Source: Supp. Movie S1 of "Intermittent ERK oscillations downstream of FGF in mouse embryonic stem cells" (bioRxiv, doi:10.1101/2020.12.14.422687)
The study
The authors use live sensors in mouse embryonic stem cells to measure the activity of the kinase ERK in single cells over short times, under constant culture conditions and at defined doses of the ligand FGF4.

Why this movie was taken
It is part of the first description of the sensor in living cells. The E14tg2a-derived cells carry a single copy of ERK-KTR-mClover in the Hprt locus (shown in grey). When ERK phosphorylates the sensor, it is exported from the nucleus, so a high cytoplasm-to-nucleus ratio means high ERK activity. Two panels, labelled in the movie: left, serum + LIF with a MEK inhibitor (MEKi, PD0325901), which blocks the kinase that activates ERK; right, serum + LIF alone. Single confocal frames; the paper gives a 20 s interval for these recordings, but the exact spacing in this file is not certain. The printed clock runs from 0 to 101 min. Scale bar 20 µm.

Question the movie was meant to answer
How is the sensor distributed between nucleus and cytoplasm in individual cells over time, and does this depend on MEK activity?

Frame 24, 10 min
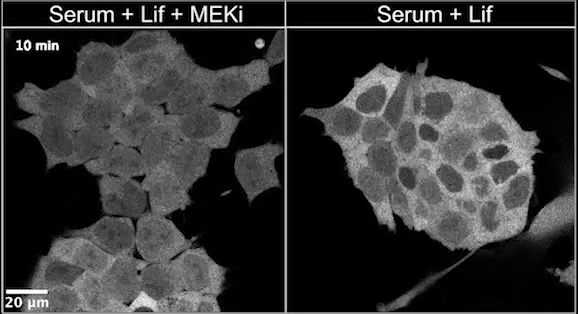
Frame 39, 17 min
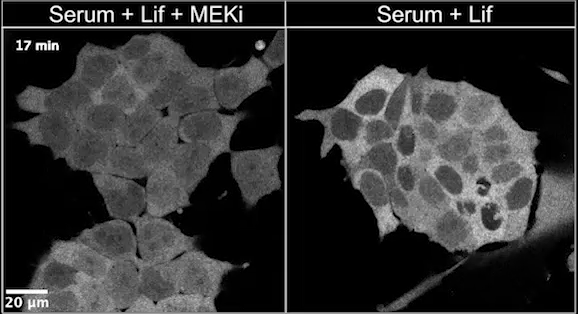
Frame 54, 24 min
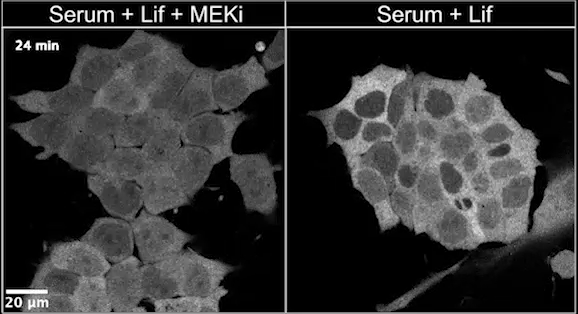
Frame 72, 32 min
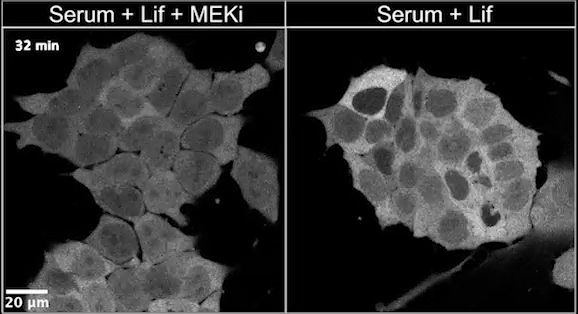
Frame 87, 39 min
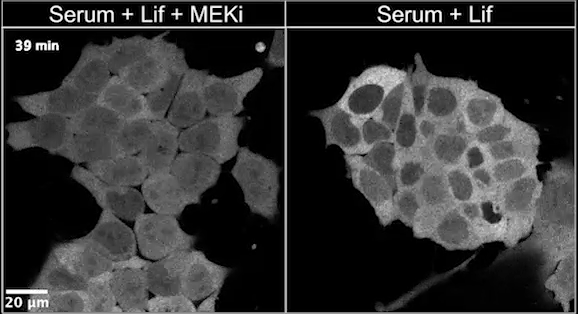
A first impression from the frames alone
A wedge-shaped cell seems to pulse about 10 min before its folded-nucleus neighbour, up to three times. A bright cytoplasmic wedge reaching the colony margin appears at about 2 min, 21-25 min (with a dark two-lobed nucleus) and 51-54 min (with a small dark nucleus in the same position). The folded nucleus next to it starts to empty at about 11, 31 and 62 min. Both series have intervals near 20 and then 30 min, with a lag near 10 min. The notes treat the 22 and 51 min events as different cells; their position makes one repeatedly firing cell likely. A repeated order could mean short-range signalling from one cell to the next or shared history as sisters. The 2 min event is weakest, because its nucleus is poorly seen, and three matches in one pair may be chance.

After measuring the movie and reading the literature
Two neighbouring stem cells pulse in repeated order
In one touching pair of mouse stem cells, all four ERK pulses of one cell came 11-13 minutes after a pulse in the other, but one of five clear pulses in the first cell went unanswered and the colony shows no general neighbour effect, so chance between two independent pulsers is the best explanation.

What would be needed first: a blind ranking of this pair against all neighbours, and a perturbation. Neither was possible, and the weaker tests run are mixed.

In mouse embryonic stem cells the ERK sensor leaves the nucleus when ERK is active, so an active cell shows a dark nucleus in bright cytoplasm. The first reader saw a wedge-shaped cell do this about 10 min before its folded-nucleus neighbour, three times.

The pulses are real. The folded nucleus empties at 11, 32 and 62 min, and its time course matches trace 20 of the authors' Fig. 1 Supp. 3, including a small shoulder before the second pulse. The wedge brightens at 3, 24 and 53 min, and its small nucleus darkens as it does so (r 0.89 and 0.85). The wedge stays between the same two nuclei, so one repeatedly firing cell is likely. The nucleus leaves the plane and returns with another shape, so identity is inferred.

The event list was incomplete. The wedge also pulses at 17 and 77 min, and the folded cell weakly at 29 min. With these, four of four folded-cell pulses follow a wedge pulse by 11-13 min, but only four of five clear wedge pulses are followed. The 77 min one goes unanswered for 24 min.

Is the order meaningful? For this pair, random trains with the paper's interval statistics match as tightly in 0.6-0.7% of trials with four events, or 4-5% with the three large ones. But the pair was picked by eye from about 45 near pairs. Correlation is nearly symmetrical: 0.51 with the wedge leading, 0.48 with it trailing. Two of 23 other nuclei, neither touching, correlate with the folded cell as well. The automatic track of the wedge nucleus gives lags of 19, 26 and 36 frames, so the tight lag depends on the cytoplasm reading. Near pairs are no more correlated than distant ones here or in Movie S2, but that test missed an inserted control and is weak.

Two independent pulsers with similar rhythms explain this best. Relay, common drive and shared ancestry remain untested. In what I read, the source paper analyses cells singly. A later study reports ESC pairs with matched pulse trains within 25 min either way, often not adjacent, with daughters not synchronised. At most, this single pair is a new example of that. A test needs many pairs, z-stacks with nuclear and membrane markers, and Fgf4-mutant mosaics.

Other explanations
1. Short-range signalling from W to F (about 10%). For: 4 of 4 F pulses preceded at 11-13 min. Against: unanswered W pulse at frame 169, with F back at baseline; near-symmetric correlation; no neighbour effect in the colony. Mechanism untested.
2. Common drive or shared sister history (about 8%). For: similar successive intervals between the large events (W 45 and 63 frames, F 49 and 62). Against: no birth seen, so sisterhood untestable; another ESC study found daughters not synchronised (PMC10257726).
3. Different cells produce the wedge events (about 5%). For: nuclear shape changes, lobes fade asynchronously. Against: continuous strip between the same nuclei.
4. Focus or overlap artefact (about 2%). For: W's nucleus moves through the plane and F's cytoplasm invades the strip. Against: nucleus and cytoplasm change oppositely (r 0.85-0.89); F's pulses match the authors' trace 20.

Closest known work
Nearest: PMC10257726 (opened, passages; Sci Rep 2023, mouse ESC, FRET sensor). Some cell pairs in one colony have correlated ERK pulse trains with lags within -25 to +25 min; 161 cells, 108 pairs; not always adjacent; daughters not synchronised; a diffusible factor is suggested. Same: ESC colony, matched pulse trains, a range of lags that includes ours. Left as new: a repeated leader-follower order in one touching pair, unproven.
PMC8918804 (opened, passages): published source; no neighbour analysis found.
PMC11308913, PMC8548211 (seen in search only, not opened): ERK waves between epithelial cells.

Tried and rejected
Seeded tracking of the lobed nucleus failed (28% of frames), so a line profile tied to the neighbouring nucleus was used. Circular shifts of W's train gave 13%, but mostly measure the width of the lag window. The MEKi-patch noise control was uninformative: patches varied as much as or more than W (50th and 95th percentiles 0.054 and 0.202 vs 0.064), probably because they crossed moving edges. The near/far test did not clearly find 8 lagged copies added as neighbours (p 0.09), so its negative is weak. The search for equally tight lags among automatic top-three pulses found 0 of 342 ordered pairs; this favours the pair being unusual, but is not a fair rank, since W's own automatic track fails it too. Correction to my first draft: one of the 'other' nuclei (track 19, 24 px from F) is W itself, so two, not three, other nuclei match W's correlation. Clock reading used a wrong crop; the first S2 run returned nothing and was rerun simplified.

